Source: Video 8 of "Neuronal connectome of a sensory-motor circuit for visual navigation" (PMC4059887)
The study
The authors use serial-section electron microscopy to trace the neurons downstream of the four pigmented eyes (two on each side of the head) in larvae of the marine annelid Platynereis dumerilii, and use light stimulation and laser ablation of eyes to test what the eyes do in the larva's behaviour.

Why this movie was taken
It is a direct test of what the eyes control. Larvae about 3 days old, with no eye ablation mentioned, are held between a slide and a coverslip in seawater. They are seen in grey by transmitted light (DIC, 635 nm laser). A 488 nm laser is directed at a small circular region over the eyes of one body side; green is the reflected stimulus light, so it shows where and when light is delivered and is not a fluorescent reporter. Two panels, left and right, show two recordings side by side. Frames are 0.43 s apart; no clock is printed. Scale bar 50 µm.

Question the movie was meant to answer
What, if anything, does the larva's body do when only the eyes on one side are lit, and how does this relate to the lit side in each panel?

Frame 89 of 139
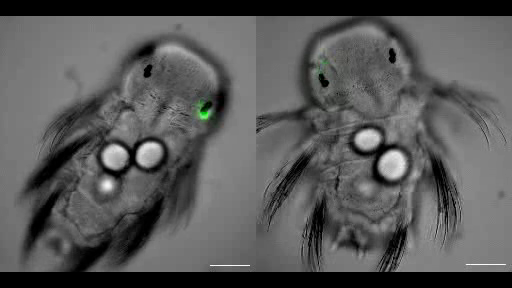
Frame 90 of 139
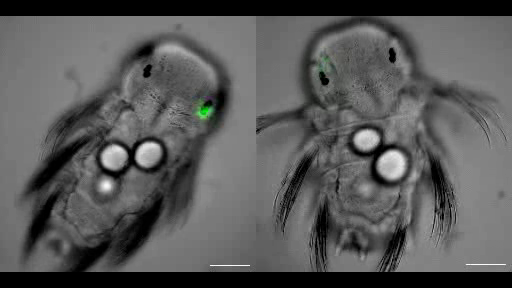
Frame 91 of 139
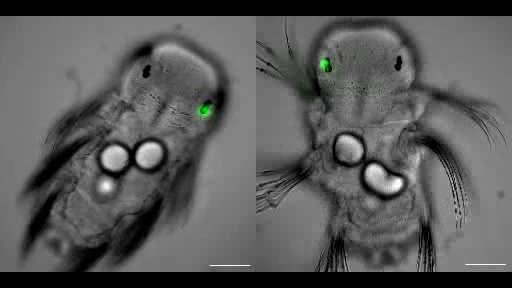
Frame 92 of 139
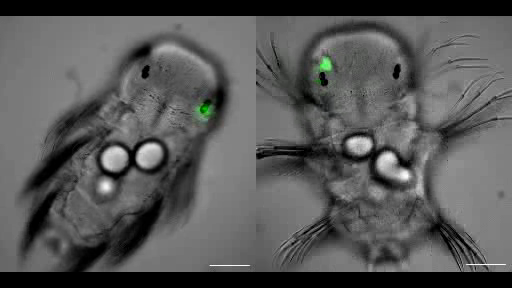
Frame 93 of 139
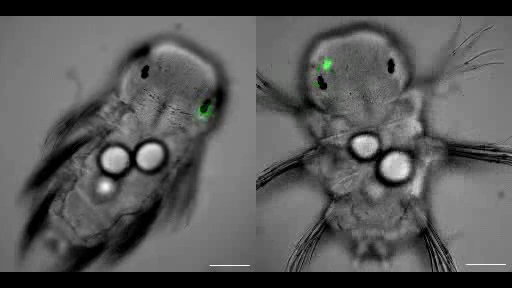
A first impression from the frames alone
A lipid droplet is dented into a kidney shape and springs round, acting as an internal force gauge. The rear droplet is nearly round at frame 90, sharply indented at 91 and 92 with the dent facing the base of the retracted parapodium, and nearly round again at 93. The front droplet flattens separately as the trunk shortens. The dent is local, so it reports a point load, probably from the inner end of the chaetal sac, an acicula or parapodial muscle, and not general body pressure. Known physics: a droplet's curvature, with its interfacial tension, gives local stress. Inference: yolk droplets could serve as natural force sensors in intact larvae.

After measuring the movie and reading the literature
Startling worm larva briefly dents its yolk oil
In one of two coverslip-held worm larvae, during its single startle-like raising of the bristled appendages, a large yolk oil droplet was kidney-shaped for two frames and round again in the next, possibly because the drawn-in base of an appendage pressed on it, which was not tested directly.

What caused the dent was not tested: there is one event, one focal plane and no label on muscle or bristle sac. The dent itself is clear. In the right larva of Video 8 the rear yolk oil droplet is almost round except in frames 91 and 92 of 139, when it becomes a kidney. Solidity falls from 0.977 to 0.819 and 0.779 and returns to 0.958 in frame 93. The dent is about 10-12 µm deep and the bright core lengthens from 36 to 53-55 µm. Nothing like it occurs in the other larva.

Could it be the distorted image of a moving round droplet? If lines were scanned horizontally, no: several rows cross the droplet twice. But the scan direction could not be established, another movie of the paper appears to have been rotated for display, and some oblique directions remain open. Such a distortion would need a there-and-back jump in two consecutive frames, so I give it 0.07. The dark rim following the dent argues against mere overlap.

The dent coincides with the most violent movement of the film, a single startle-like event in which parapodia spread on both flanks, as in the known startle (PMC6294549). It faces the unlit mid parapodium within about 10-17 degrees, but the visible base is 68-79 µm away, so something further in must press. Curved outlines and a dark wedge lie there, and aciculae are known to be drawn inwards and tilted by retractor muscles (PMC9876572). The inner parapodial complex is therefore the best candidate, at 0.55. Two facts weaken it: the lit-side parapodium also rose, without such a dent, and the unlit bristles stayed out to the side in frames 93-99 while the droplet was round. The dent thus belongs to the onset, not to raised bristles as such. A muscle band or yolk boundary remains a serious rival.

None of four other movies shows a dent, but no comparable startle was seen in the frames viewed, and the shape measure in Video 10 was noisy. So repetition is untested.

The observation is confirmed for 1 of 2 larvae; the 'force gauge' reading is only a possibility, since tension, 3D shape and coverslip load are unknown. Curvature-to-stress is established for injected calibrated droplets (PMC12325631). The source paper's text and Figures 6 and 7 report bending only. This is a mechanical by-product of a known movement.

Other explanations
1. Raster-scan distortion of a moving droplet. Against: if the fast axis is horizontal, a rigidly shifted convex body cannot be crossed twice by one line, yet rows 178-181 (91) and 169-172 (92) are; it would also need a there-and-back shift of about 12 µm plus stretching, in two consecutive frames. For: the fast axis is unknown. My noise test gave peaks mixed with body edges and codec blocks, and in video 12 an oblique lighting edge suggests displayed frames can be rotated (frame 5). A vertical axis would leave frame 91 without clear double crossings (1, same as the round droplet in frame 90) though frame 92 still has 4; oblique axes remain open in both. 0.07 as whole cause; some skew is likely.
2. Out-of-plane structure hiding part of a round droplet. Against: the core lengthens from 36 to 53-55 µm and the dark rim follows the dent. For: wedge and blurred edge in frame 92. 0.05 as whole cause.
3. Muscle band, gut or yolk-cell boundary as indenter. Not excluded: about 0.27.
4. Coverslip or general trunk compression. Would flatten rather than dent; probably contributes. 0.05 alone.
5. Splice or codec artefact: below 0.01, as droplets, trunk and bristles move coherently.

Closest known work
Nearest opened: PMC9876572 tracks inward and tilting aciculae in crawling and startling larvae and maps parapodial retractors; passages found do not mention droplet deformation. Its videos could not be viewed, so the same dent may be visible there. What is left as new is only one observed droplet dent during such a movement.
PMC12325631 (opened): stress from curvature of injected oil microdroplets with measured tension (about 3.3 mN/m) in 3D. Same principle; here the droplet is native and uncalibrated.
PMC6294549 (opened): startle with parapodial elevation; passages found do not mention lipid droplets.
PMC3027123 (opened): one large lipid droplet per macromere.
PMC10120019 (opened): lipid droplets indent nuclei; the opposite direction.
PMC11150448 (abstract only): deformable microlaser droplet force sensing.

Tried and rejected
Scan-axis test by line noise: inconclusive. Double-crossing test rejects scan skew only for some axes. Rim-inclusive area failed in frames 91-92 and is not used. Droplet-shape measure in video 10 is noisy (median solidity 0.919 left, with values down to 0.465 from bad segmentation on the right), so it is a weak control and was backed by eye. Bristle centroid by dark-pixel mean is crude. Two scripts stopped with errors, redone in a check. No stress estimate was made.

